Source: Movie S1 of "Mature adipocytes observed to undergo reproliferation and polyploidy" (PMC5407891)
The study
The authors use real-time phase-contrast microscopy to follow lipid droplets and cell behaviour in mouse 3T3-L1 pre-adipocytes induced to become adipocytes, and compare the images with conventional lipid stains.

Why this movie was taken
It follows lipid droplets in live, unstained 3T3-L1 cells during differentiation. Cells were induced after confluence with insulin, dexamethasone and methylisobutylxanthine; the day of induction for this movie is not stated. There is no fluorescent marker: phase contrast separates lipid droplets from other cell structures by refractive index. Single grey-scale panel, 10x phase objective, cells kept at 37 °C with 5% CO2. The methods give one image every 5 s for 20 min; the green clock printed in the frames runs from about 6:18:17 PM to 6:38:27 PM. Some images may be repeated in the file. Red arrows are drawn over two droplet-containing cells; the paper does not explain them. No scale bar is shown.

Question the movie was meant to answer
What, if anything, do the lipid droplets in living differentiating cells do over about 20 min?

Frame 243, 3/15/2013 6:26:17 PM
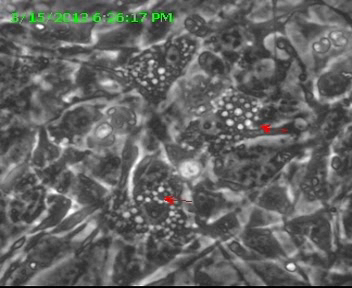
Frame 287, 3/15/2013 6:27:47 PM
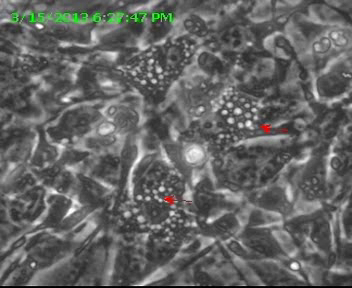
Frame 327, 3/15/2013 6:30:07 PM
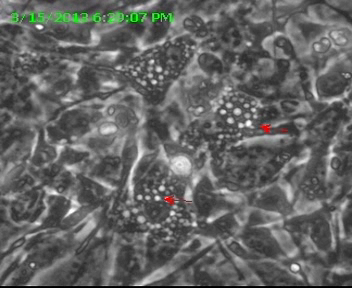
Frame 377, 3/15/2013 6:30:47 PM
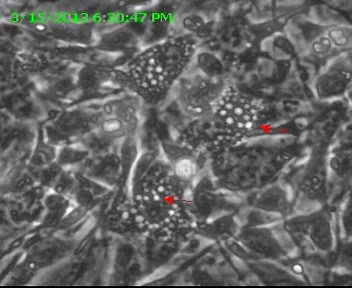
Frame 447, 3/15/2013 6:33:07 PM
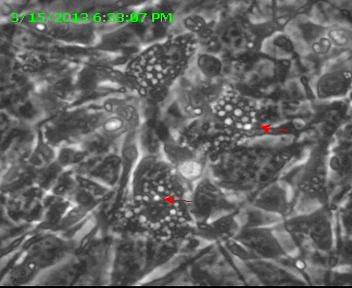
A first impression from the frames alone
Two touching droplets become one within a single clock step in an untreated differentiating adipocyte. Seen: two droplets touch at 6:28:17. One brighter, slightly egg-shaped droplet lies midway between them at 6:28:27, rounds up, and stays single to the end. Neighbouring droplets do not change with it. Established: merged monolayers pull the neutral-lipid core into a sphere, while CIDEC-type transfer shrinks one partner gradually; earlier 3T3-L1 work cited in the notes found fusion rare without chemical triggers. Inference: true fusion is the best reading, in which case spontaneous fusion occurs in at least one cell during ordinary differentiation. One droplet sliding under the other remains possible.

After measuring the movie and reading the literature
Two fat droplets fuse within ten seconds
In one living mouse fat cell, two small fat droplets that had sat side by side for about ten minutes became one larger droplet within about ten seconds and stayed one to the end of the movie, an example of the droplet fusion the authors say this movie shows.

What could not be tested comes first: there is one focal plane, no lipid marker and no scale, so depth and true volume are out of reach. Fusion is therefore an inference from one droplet pair in one cell.

What is seen is clear. Two small lipid droplets beside the arrow tip are separate in the image clocked 6:28:17 (frame 305) and single in the next, 6:28:27 (frame 307). The movie shows a new image every 10 s, with repeats, so joining took about 10 s or less.

The pair had been neighbours from the start, centres about 5 px apart for ten minutes (earliest fits less secure). Each moved about 0.2 px per step. At the event both positions were lost and one peak appeared 2.0 and 2.9 px away, while four neighbours moved 0.15-0.31 px. It lies within 0.5 px of the pair's intensity-weighted midpoint. Across the old axis the width rose from 4.1 and 3.6 px to 5.0 px, with neighbours nearly unchanged. It starts elongated (1.25), becomes nearly round over one to two minutes, and stays single in every later frame sampled.

The best reading is true coalescence. Simulated stacking of the two droplets gives at most 4.6 px across the axis, although this is not real phase optics, so overlap in depth remains possible. Slow transfer fits poorly: neither partner shows a pre-event trend beyond those of its neighbours. Against a neat account, fitted intensity rose by 9% on average and went on rising later, and the volume test depends on the assumed blur.

A screen of 5,729 close-pair steps gave 41 candidates. Twelve persisted and only this one brightened. The dim ones are undecided, so I give no rate.

The finding is not new. The abstract, Methods, Results and legend of the source paper present Movie S1 as lipid droplet fusion, and an arrow points to this pair. None of its four figures shows the event, and the other two movies cannot test it.

PMC3009727 saw no fusion in control 3T3-L1 adipocytes but rapid fusion with high-dose fusogens, joining in under 10 s and merging over about 100 s. This event has a similar time course with no fusogen mentioned. PMC4755750 describes slow transfer instead. One event, after an induction cocktail and undocumented handling, says nothing about frequency or cause. What is added is a time course for one event of a kind already reported from this movie.

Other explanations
Overlap in depth (about 7%): one droplet sliding under the other. Against: needs 2-3 px moves in 10 s where this pair moved at most 0.34 px, no separation in 10 min, and simulated overlap is too narrow across the axis. The simulation adds or clips Gaussian spots and is not real phase optics, so this is not excluded without z.
CIDE-type gradual transfer (about 1%): predicts one partner shrinking over minutes. Over frames 205-305 the partners' intensity trends were -8.4% (p 0.07) and +2.2% (p 0.72), within the neighbours' range of -22% to +7%. Over the shorter span from frame 245 the right partner fell from 2413 to 1902 without a matching gain in the left (2263 to 2108), a small change that does not look like transfer.
Splice, focus jump or codec artefact (about 2%): neighbours do not jump or widen together, and the change persists through later refreshes.

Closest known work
Nearest: PMC5407891 (source, opened), same movie and same claim of fusion; left as new only the time course of one event.
PMC3009727 (passages read): in 3T3-L1 adipocytes brightfield time-lapse found no fusion under control conditions but rapid fusion with 50 uM H-89, ML-7 or SR 59230A; under 10 s joining then about 100 s merging, volume conserved. Similar kinetics here; no fusogen is mentioned. That paper also warns that apparent fusions can fail in the x-z plane, a check not possible here.
PMC4755750 (passages read): differentiating brown pre-adipocytes and CIDEA-expressing 3T3-L1 cells merge droplets by slow donor-to-acceptor transfer. Different kinetics.
PMC9296665 (passages read): a time-lapse droplet-droplet fusion in an adipocyte-like cell overexpressing stomatin, on an hour:minute clock; same kind of event, different condition.
PMC6528968 (search result only): label-free Raman imaging of droplets in human adipocyte differentiation.

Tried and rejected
A two-droplet fit tracked backwards lost the pair before about frame 260 and was replaced by a six-droplet fit. Volume test: blur-dependent, not decisive. Search for more fusions: my first description of the other 41 candidates as mostly flicker was too strong. 12 of 41 persist, but 11 of those are dim and do not gain brightness; two candidate areas viewed closely showed no clear fusion. They are neither confirmed nor excluded, so no rate is claimed. The upper arrowed droplet was not measured.

